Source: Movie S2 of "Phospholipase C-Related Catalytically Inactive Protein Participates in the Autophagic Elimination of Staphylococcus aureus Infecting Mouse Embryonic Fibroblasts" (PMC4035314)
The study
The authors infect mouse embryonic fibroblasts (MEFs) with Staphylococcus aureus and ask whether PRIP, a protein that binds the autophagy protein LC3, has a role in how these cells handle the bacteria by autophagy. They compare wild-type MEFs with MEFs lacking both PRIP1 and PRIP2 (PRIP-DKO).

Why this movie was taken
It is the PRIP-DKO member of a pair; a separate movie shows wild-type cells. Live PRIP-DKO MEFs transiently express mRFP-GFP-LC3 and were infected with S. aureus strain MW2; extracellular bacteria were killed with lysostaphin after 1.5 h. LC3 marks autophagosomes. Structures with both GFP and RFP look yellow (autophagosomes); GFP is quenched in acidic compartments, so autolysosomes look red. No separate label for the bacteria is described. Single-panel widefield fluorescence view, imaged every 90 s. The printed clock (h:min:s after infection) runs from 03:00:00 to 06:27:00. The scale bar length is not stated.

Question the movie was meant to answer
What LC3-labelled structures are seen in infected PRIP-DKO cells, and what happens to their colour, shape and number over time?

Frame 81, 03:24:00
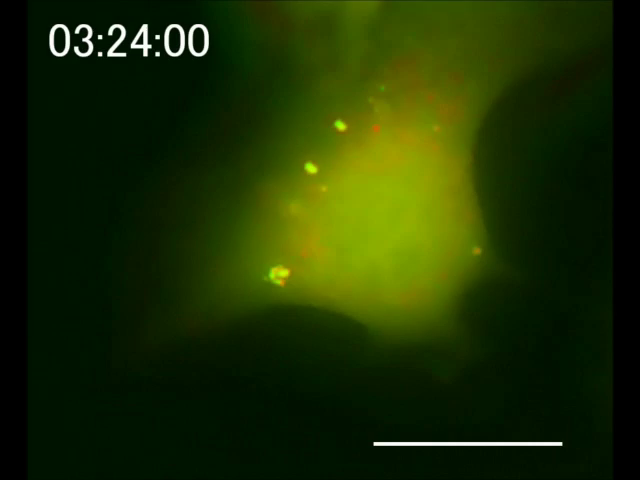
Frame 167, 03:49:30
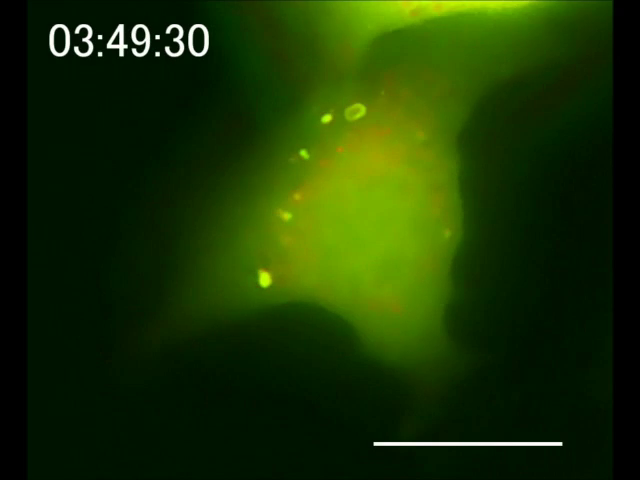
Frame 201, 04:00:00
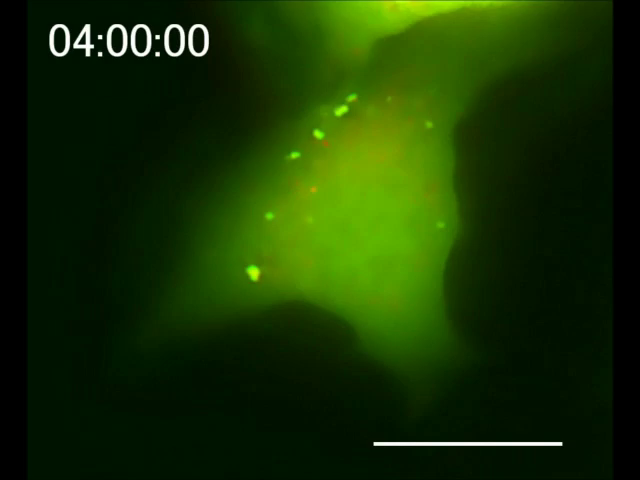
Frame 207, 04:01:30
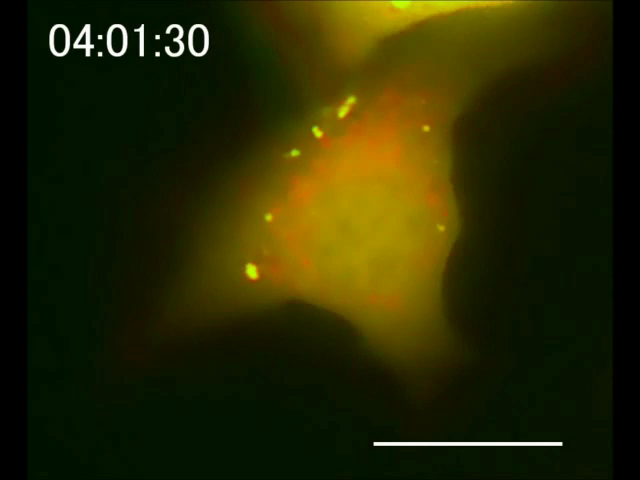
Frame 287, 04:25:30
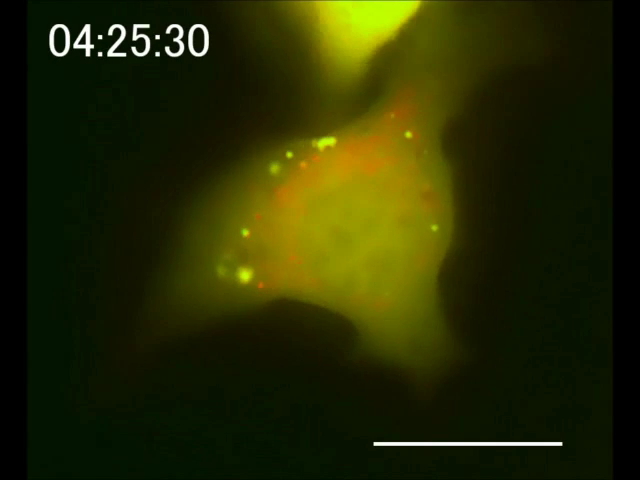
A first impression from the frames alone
New LC3 rings repeatedly arise beside older LC3-positive bodies. Seen: the third and fifth rings both form next to the first compartment's body, the sixth appears beside the fading second remnant, and the second and fourth form close to bright GFP-positive puncta. Only the first ring lacks an obvious bright neighbour. Inference: a remnant may seed new compartments by donating membrane or conjugation machinery, by re-inflating, or by releasing surviving bacteria that damage nearby membrane. Perinuclear crowding of organelles could produce the same pattern by chance. The earlier notes treat each ring separately and do not raise this recurrence.

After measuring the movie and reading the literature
Some new LC3 rings appear beside older ones
In bacteria-infected mouse cells, some new rings of the autophagy protein LC3 form right beside older LC3 bodies (two of five in the mutant cell, two of three in the normal cell), but overall they are not clearly closer than chance, and whether the older body helps to make the new ring is untested.

LC3 marks autophagic membranes. In this infected PRIP-knockout fibroblast, LC3 rings come and go for three and a half hours. The first reader saw new rings born beside older LC3 bodies and asked whether remnants seed new ones.

The tests that would settle this, with labelled bacteria, depth and photoconverted LC3, cannot be run on these movies, and my placement test came out mainly against the claim.

All six rings are real, but the recurrence is weaker than stated. Two of five later rings, the third and fifth, clearly form against the first body. The second lies about two ring diameters from any neighbour. The fourth, 22 pixels from a punctum, was faintly present at 4:45, faded and returned. The sixth was already a crescent by 4:50 and is not a late birth. Against random cytoplasmic positions, rings two to six are not significantly close (p = 0.10-0.23). Scoring ring three later, with its own punctum removed, is borderline (p = 0.044-0.088).

In the single wild-type movie, two of three later rings form beside an older body and the third arises alone. So the pattern can occur with PRIP present; rates cannot be compared from one cell each. One wild-type case is informative: a dark, LC3-free void near the first body is visible from 3:00 and is coated with LC3 at 3:27-3:30. Forward tracking supports its continuity. That compartment existed before its ring.

I therefore favour clustered vacuoles, coated one after another, at about 45%. The paper's confocal figures show LC3 rings packed together, many around labelled bacteria. But the clear void precedes one ring of nine. No knockout site shows it convincingly: ring five has a strong void beside it that stays uncoated. An automated backward search found no enrichment, and missed the visible wild-type void too, so it decides nothing.

Ring three follows a faint streak and a punctum that grows as crescents. That fits membrane hand-over, or an ordinary phagophore on a neighbour. Blurred discs that sharpen show different depths, so some births and contacts may be focus or projection.

The paper does not discuss birth sites in the passages read, yet Figure 4A shows one adjacent birth in each genotype. The nearest published result is separate LC3 vacuoles around Streptococcus chains that cluster and fuse; LC3 filaments from S. aureus phagosomes also touch neighbours. What remains is a modest description from two cells.

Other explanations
1. Chance in a crowded perinuclear zone as sole cause (~25%). For: rings 2-6 p = 0.10-0.23; a WT ring with no neighbour. Against: W2 rank 0.02; borderline p = 0.044-0.088 when R3 is scored at ring stage.

2. Donation or seeding by the older body (~15%). For: R3 follows a streak and punctum and grows as a crescent; the third WT ring grows from a remnant's flank. Against: an isolated WT ring and R1 needed no near body; the W2 void predates its ring; a phagophore on a neighbouring vacuole would look the same.

3. Bacteria released and recaptured nearby (~8%). For: timing allows it. Against: bacteria are unlabelled in the movie; the W2 void predates its ring by 27 min.

4. Focus or projection (~7% as main cause). For: discs that sharpen into rings (R1, R2) and a diffraction-like disc at 4:06-4:07.5 show different depths, so some births may be entries into focus and some contacts overlap. Against: R3 and R5 change shape while their neighbours stay sharp.

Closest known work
Nearest: PMC2777386 (opened, passages). Group A Streptococcus: separate small LC3 vacuoles around each chain gather in grape-like clusters and fuse; GFP-Atg5 spots emerged adjacent to bacteria in 58.3% and in bacteria-free regions in 41.7%. Same: neighbouring LC3 compartments arising separately. Differs: other bacterium; fusion; no distance to older LC3 bodies.
Left as new: only that in S. aureus-infected MEFs 4 of 8 later rings arise beside an older, often collapsed LC3 body, and that one forms on a void visible 27 min earlier.

PMC4035314 (source, opened): Fig 4A shows two of these births, undiscussed.
PMC5632962 (opened, passages): S. aureus in CHO cells; LC3 filaments grow from one phagosome and contact a neighbour; a possible parallel for the R3 streak; no new ring described there in what I read.
PMC8013776 (opened, passages): LC3-labelled S. aureus phagosomes; no birth-site analysis seen.
PMC3399381 and PMC6957511: abstract openings only, not opened.

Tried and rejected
- First placement test counted scale-bar and frame-edge peaks as bodies; redone in a check, still not significant for rings 2-6.
- A check's favourable R3 scoring (p = 0.02-0.05) counted R3's own punctum at two thresholds; corrected in a check to p = 0.044-0.088.
- Backward search for voids at ring sites: no enrichment (p = 0.43 DKO, 0.93 WT) and W2 itself scored 0.80, 0.32 and 0.54, so the test fails its positive control and proves neither presence nor absence.
- Forward tracking supports only W2. Candidates include nucleolus-like spots and many tracks merge, so its 1 of 43 is not a count of vacuoles.
- Pooled WT proximity p = 0.19-0.24.
- Colour not used for acidity because display gain jumps.

